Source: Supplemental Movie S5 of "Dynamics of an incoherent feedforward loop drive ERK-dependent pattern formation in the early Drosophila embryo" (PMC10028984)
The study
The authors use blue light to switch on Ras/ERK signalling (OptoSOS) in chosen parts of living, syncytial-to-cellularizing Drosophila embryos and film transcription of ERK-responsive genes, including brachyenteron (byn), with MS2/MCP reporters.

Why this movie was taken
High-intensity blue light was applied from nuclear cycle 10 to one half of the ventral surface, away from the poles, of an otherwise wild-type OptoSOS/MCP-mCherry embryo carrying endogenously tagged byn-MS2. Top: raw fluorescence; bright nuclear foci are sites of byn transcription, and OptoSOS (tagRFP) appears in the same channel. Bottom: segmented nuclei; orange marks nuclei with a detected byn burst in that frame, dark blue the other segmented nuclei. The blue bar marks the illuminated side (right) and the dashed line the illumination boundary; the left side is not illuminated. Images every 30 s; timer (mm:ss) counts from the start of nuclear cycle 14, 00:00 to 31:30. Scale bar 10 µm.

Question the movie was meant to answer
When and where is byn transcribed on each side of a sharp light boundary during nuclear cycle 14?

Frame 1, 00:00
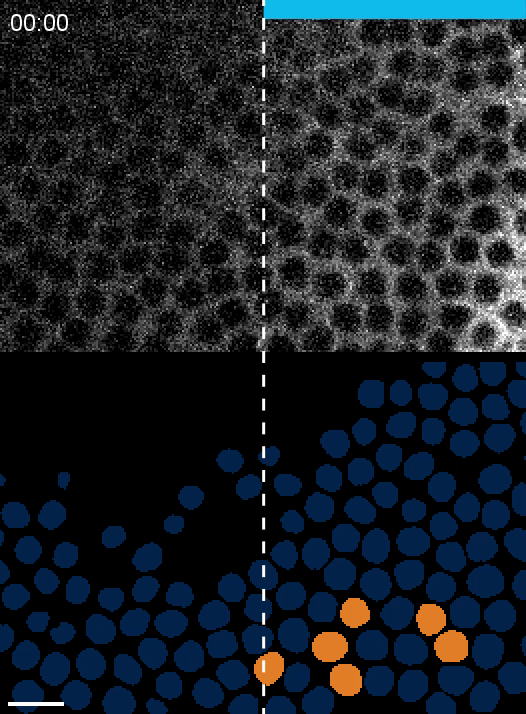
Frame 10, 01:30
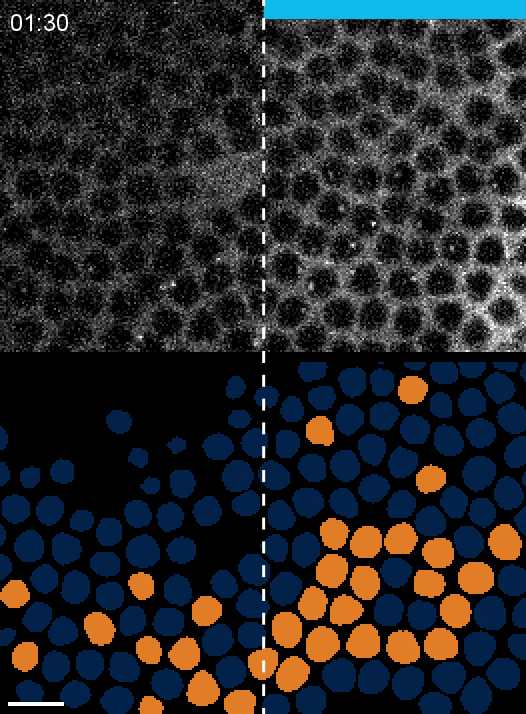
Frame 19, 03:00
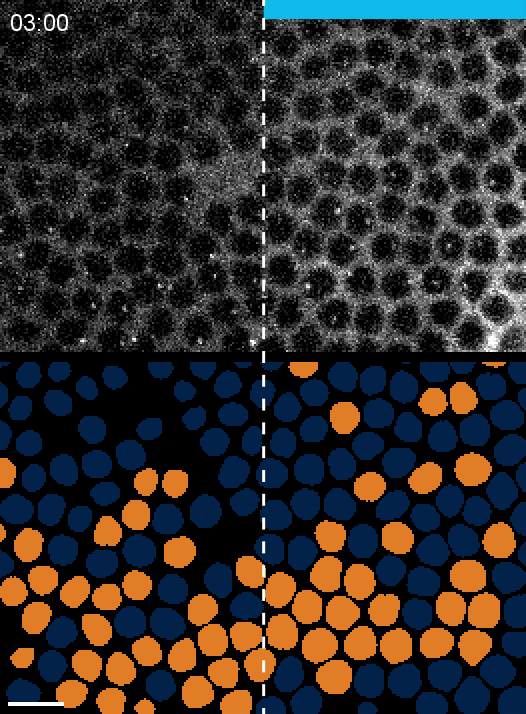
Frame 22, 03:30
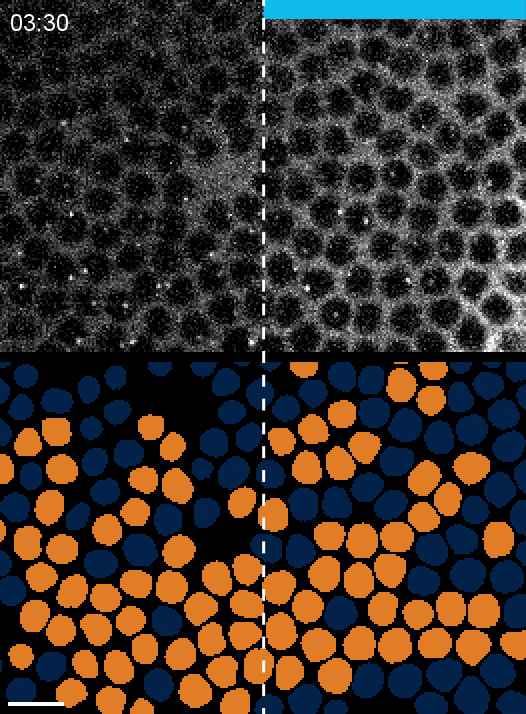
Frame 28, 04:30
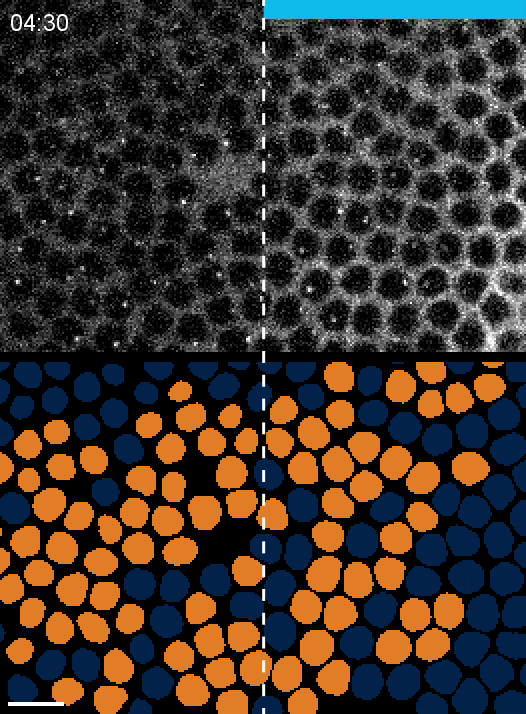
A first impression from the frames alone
OptoSOS recruitment changes within about one cell at the light edge, but byn activity extends more than 40 µm beyond it. Seen: cytoplasmic and membrane OptoSOS signal steps up along a straight line at the boundary, increasingly clearly as the membrane network sharpens. Curvature or focus would not readily draw a straight step there, which answers the hedge in note 0. byn nevertheless fires as far as the unlit margin of the field from about 03:00 to 09:00, so its full range is cut off. Known: ERK-dependent factors can diffuse through a syncytium, and weak ERK input can be enough for tailless. Inference: visible recruitment greatly underestimates the signalling range, either because weak scattered-light recruitment lies below background or because active ERK or Tailless spread during earlier cycles. The mismatch gives a length scale worth measuring.

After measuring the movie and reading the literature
Gene switches on far beyond the light edge
Blue light given to half of one fly embryo recruits its signalling switch with an edge about four nuclei wide, yet byn fired in 13 of 14 tracked nuclei 40–47 µm into the dark half; the source paper already reports and explains this.

The question is how far an ERK-dependent gene responds beyond a sharp light edge, and whether the visible optogenetic tool has the same range.

What cannot be tested comes first. This movie carries no readout of light dose, ERK or diffusion, so it cannot say why the ranges differ. None of the four other movies has a boundary in view, so repetition rests on the paper's figures.

byn does fire far into the dark half of this one embryo. Between 03:00 and 09:30, 13 of 14 tracked nuclei at 40-47 µm fired at least once, 10 of them in three or more frames. Marked far nuclei carry a raw spot about twice as strong as unmarked ones. At 20-25 min byn persists in 33 of 36 nuclei at 20-40 µm in the dark and in 0 of 55 at 10-40 µm in the light. The furthest centroid, 46.3 µm, is at the field edge, so the true range is cut off.

The claim of a one-cell recruitment edge came out wrong. OptoSOS signal rises from 10% to 90% over 23-27 µm, in four of four strips, about four nuclear spacings. The mismatch survives but is smaller than described. A far tail is not established: the outer slope is uneven between strips, and a flat tail would be invisible.

The paper reports the finding. It states that byn foci extend up to 50 µm, contrasts 'relatively precise' light and OptoSOS boundaries with graded ERK, Tll and Hkb, and poses the same scatter-or-diffusion choice. Fig 4C is this movie. Fig S5 plots every step and a photoconversion test. Fig S4B shows four embryos, Fig 5 repeats the effect at the pole, and low light gives almost none. The nearest other paper, PMC12356409, finds the same roughly 50 µm gap between natural Torso activity and ERK.

The best explanation is the authors': activated components move through shared cytoplasm (about 75%, inferred). Weak direct recruitment is the main rival (about 18%). A dose eight times lower drives byn with recruitment 'only barely detectable', Fig S5B is graded, and the photoconversion Methods do not match the 'same optical path' in the text. Against it, low-light embryos that transcribe tll show enrichment well above the 5-7% falling tail allowed here.

What is left as new is one edge width in one embryo.

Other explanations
1. Scattered light or weak direct SOS recruitment causes most of the far response: about 18%. The decisive test (light dose inside the embryo at -40 µm, or byn with light applied only after cellularization) cannot be run here. FOR: an 8-fold lower dose drives byn with recruitment 'only barely detectable'; Fig S5B has a tail; a flat tail is invisible to my measurement; the light profile is one image; the tdEOS Methods describe a full-field 405-nm laser and a shifted stage, whereas the text says 'the same optical path', so that control may not measure scatter of the patterned 447-nm light. AGAINST: sharp light profile, floor about 4% that may be camera offset; Fig 2D enrichment levels.

2. Recruited SOS or active Ras itself moves laterally: a form of the leading explanation. It could give the 15 µm shoulder; not separable from rival 1 here.

3. Tll protein alone spreads while ERK stays local: under 5% as sole cause, because tll is transcribed in the unlit region from NC11 (Fig 4E) and miniCic responds there.

4. Artefact (false orange calls or endogenous byn): under 2%. Raw foci match masks. Dark embryos show zero byn and hkb bursts in this region; one dark tll embryo shows a few bursts in Fig S1A although the legend says none.

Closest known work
PMC10028984 (source, opened): same movie, mismatch, length scale and interpretation. Left over: only my measured edge width (about 4 nuclei) in this embryo.
PMC12356409 (opened): natural Torso activity is narrow and ERK/miniCic about 50 µm wider, attributed to syncytial diffusion; differs in using the natural input and a receptor biosensor.
PMC11741313 (preprint of the same work; search result only).
PMC10482391 (published version of the source; attempted, not in the open collection).

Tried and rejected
A far recruitment tail: slope uneven between strips (0.09-0.62), not established. Triplicated frames are video padding. Template matching for whether the Movie S1 high-light embryo is this one gave inconsistent offsets, peaks no better than about 0.64: undecided, so S1 is not counted as independent. S1 low-light grey levels (non-nuclear 81-91 against 138-158 high light) were rejected as a quantitative comparison because display scaling may differ; taken at face value the low-light level exceeds this movie's dark side (about 46-49). Whole-column means were rejected because cell texture dominates. Orange masks mark identified bursts, so my fractions are not the paper's gap-filled 'bursting state'.

